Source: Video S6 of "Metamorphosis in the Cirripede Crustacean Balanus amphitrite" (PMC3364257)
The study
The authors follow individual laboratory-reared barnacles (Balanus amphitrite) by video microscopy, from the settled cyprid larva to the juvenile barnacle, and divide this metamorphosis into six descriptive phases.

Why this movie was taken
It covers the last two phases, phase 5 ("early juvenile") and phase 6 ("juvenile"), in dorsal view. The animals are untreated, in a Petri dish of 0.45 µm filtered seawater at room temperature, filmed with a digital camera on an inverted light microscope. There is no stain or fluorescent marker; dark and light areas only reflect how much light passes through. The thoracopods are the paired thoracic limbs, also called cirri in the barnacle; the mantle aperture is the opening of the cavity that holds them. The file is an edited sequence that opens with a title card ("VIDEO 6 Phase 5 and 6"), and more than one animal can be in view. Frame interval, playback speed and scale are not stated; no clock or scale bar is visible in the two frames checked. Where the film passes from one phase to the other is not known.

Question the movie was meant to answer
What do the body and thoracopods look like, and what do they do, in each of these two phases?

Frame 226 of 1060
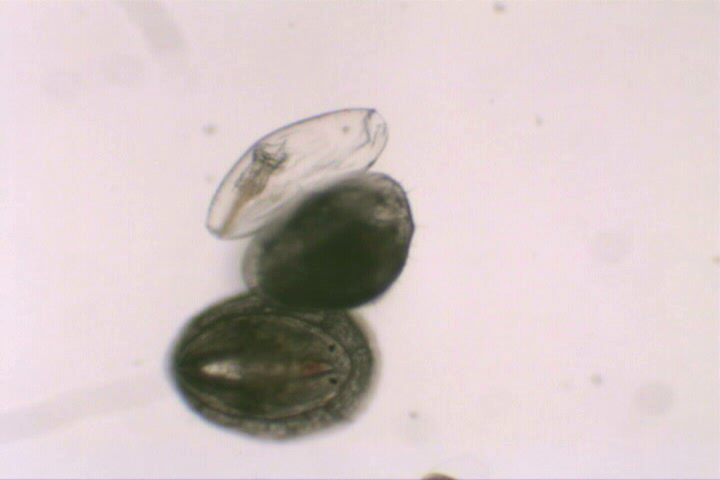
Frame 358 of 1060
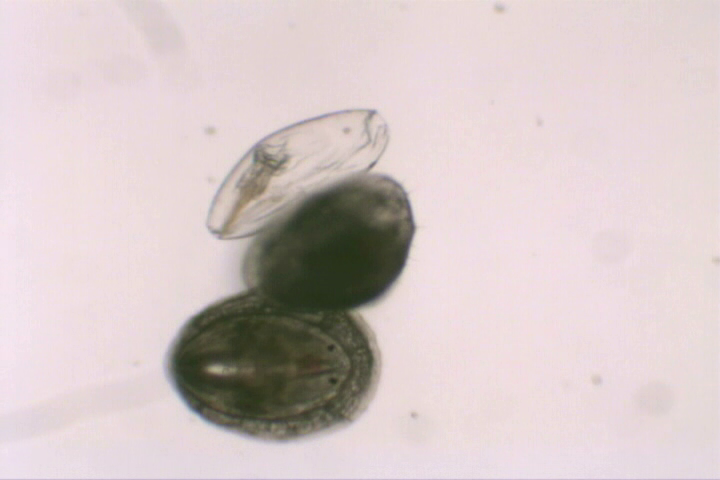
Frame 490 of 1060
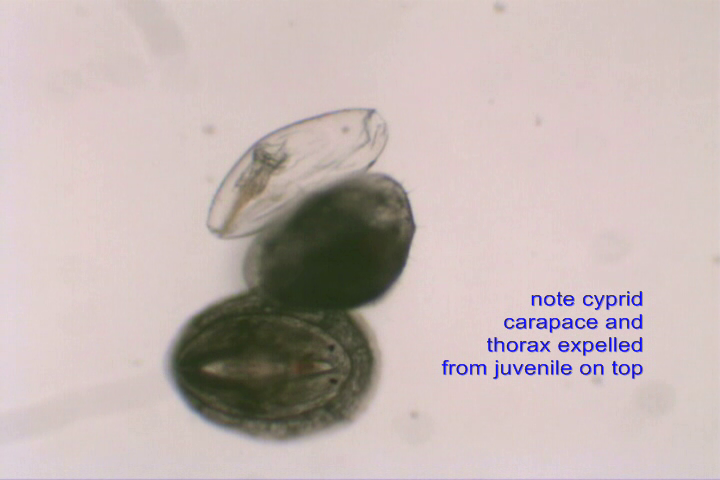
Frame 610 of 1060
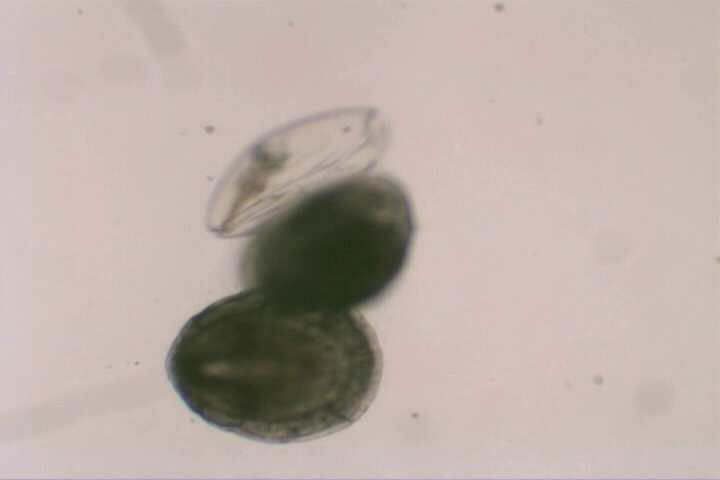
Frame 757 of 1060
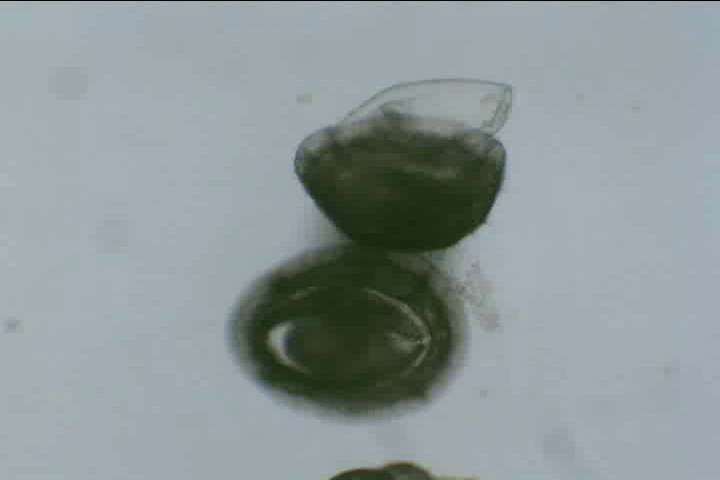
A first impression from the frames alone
Aperture closure coincides with dimming of the field: a possible early shadow response. Seen: the slit is open at 490, nearly gone at 520 and thin again at 550-580, while the dark spots stay sharp. The background looks darker from about 520 through 610 than at 430-490. The notes also record the upper animal's flicker fading after about 530. Established: many barnacles retract and close when light drops, through their ocelli. Inference: both early juveniles may have responded to the dimming, and the lower one then reopened while the field was still dim, as an adapting response would. That would put a working photoreceptor-to-muscle pathway before any visible cirral extension. Weakness: this is one coincidence, and camera exposure or an editing fade could cause the darkening.

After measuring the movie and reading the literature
Young barnacles pause during dimming; cause unproven
In one film clip two young barnacles stopped beating their limbs, and one shut its opening, during or just after a gradual dimming of the picture, but the timing is no better than chance can explain and one of them paused in the same way under steady light.

A controlled test of light cannot be made from this film, and the timing tests that could be made do not favour a response to shadow: the count is one dimming, in one clip, with two animals, one of which (1 of 2) clearly closed.

What is seen is the following. Early juveniles of Balanus amphitrite beat their short thoracopods inside the mantle. The lower animal's slit brightens about every 11 frames, and the upper animal flickers at a similar rate. The background is constant to frame 435, then falls about 14% in pixel value by 530. This is in the original footage: it halts at each duplicated frame, while a caption fade does not. Blue falls most, as with a dimmed tungsten-type lamp, but camera adjustment could do the same.

The lower animal kept time through the first half of the dimming, with beats at 437, 447, 459, 469, 481 and 491. It then shut within about ten frames, stayed shut to about 520, partly reopened, and did not beat again until 603. This was not defocus. The upper animal lost its even rhythm after 481 but still beat at 499, 515 and 527, at nearly its earlier rate, and stopped only when the dimming was almost over.

Several measurements go against a light response. The closure comes five beats after onset, in the slowest stretch of the dimming. The lower animal had another beat-free gap, 313 to 387, in steady light, so only 1 of its 2 gaps fits the dimming; the upper animal was quiet at 225-257 in steady light. Moving the dimming window at random catches at least one lower-animal gap in 49% of cases, and the shared quiet time of the two animals arises in 17%. S5 also shows irregular beats in steady light.

In favour: this is the only long quiet period shared by both, the closure is sharper than anything earlier, and no shake was measured when it began. Yet an operator was at work: focus moved at 337-357, the preparation shook at 545-597, focus moved again at about 600.

The other three movies opened have steady light in the phase 5 shots measured. The passages read and all four figures and the table contain no lamp change, pause or light response. The nearest opened paper scores closing and beating in adults of another species (PMC8292928).

I put spontaneous pausing at about one half, and light and handling at about one quarter each. Cause and photoreceptor are untested.

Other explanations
1. Dimming-evoked closure (shadow response), about 25%. For: a real change comes first; no image shake at closure; slit partly reopens in the dim. Against: five normal beats after onset (9.6 per 100 frames in the first half, no slowing); closure starts in the slow stretch and before the second fast step; over 20 frames after the equally fast first step; upper still beats at 499, 515, 527; both shift tests unremarkable. A slow cumulative threshold could rescue it.
2. Handling or vibration, about 25%. For: focus moved at 337-357, brightness at 437-530, shake at 545-597, focus again at about 600. Can explain why both stay quiet late. Against: frame-to-frame edge movement at 481-500 (lower edge 0.33 px, upper edge 0.22 px) is no larger than in the quiet baseline at 229-315 (0.50, 0.44), while the method detects the later shake (1.50, 1.06). Vibration too fast or fine to image is not excluded.
3. Camera exposure or white balance rather than lamp: not excluded, in which case there was no stimulus. The larger blue loss suits a dimmed tungsten-type lamp but does not prove one. Editing fade: rejected.
4. Defocus: rejected for 491-520; it does confuse the apparent closure at 339-351.
5. Contact between the touching animals: weak; the upper kept beating through the lower's first gap.

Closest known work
Nearest opened: PMC8292928 (passages), adult Balanus glandula scored as closed, testing, pumping or beating; same switching between open, beating and closed states, but adults of another species, and no shadow test in the passages read. PMC3364257 (passages and all figures): same animals; reports beating and contractions, not pauses or light. PMC5904973 (passages): shadow reflex defined as defensive withdrawal when light falls, in an annelid with controlled stimuli. The adult barnacle shadow reflex is established knowledge that I recalled; no openly readable paper on it turned up. What is left as new is small: pauses and one closure in phase 5 juveniles, measured here in 2 animals of one clip. No paper on light responses of early juvenile barnacles was found, but the search covers only titles and abstracts in PMC.

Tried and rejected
A first slit/body brightness ratio used the wrong rows and was replaced by a slit-profile measure. Frame-difference motion in the upper animal seemed to rise after 545; tracking showed image shake, which also makes late upper-animal flicker harder to read. Registration failed once and was rerun. First S4 boxes were misplaced; re-centred in a check. The sliding arrest score was blurred and is not used; it was replaced by gap counts and shift tests, which did not support a link. The carapace edge did not register the later shake (0.62 against 0.56 px) and is not a useful shake gauge. Phase 6 background is steady to within 0.5 grey level after its first frames, so no light test there. Only every second frame was available.

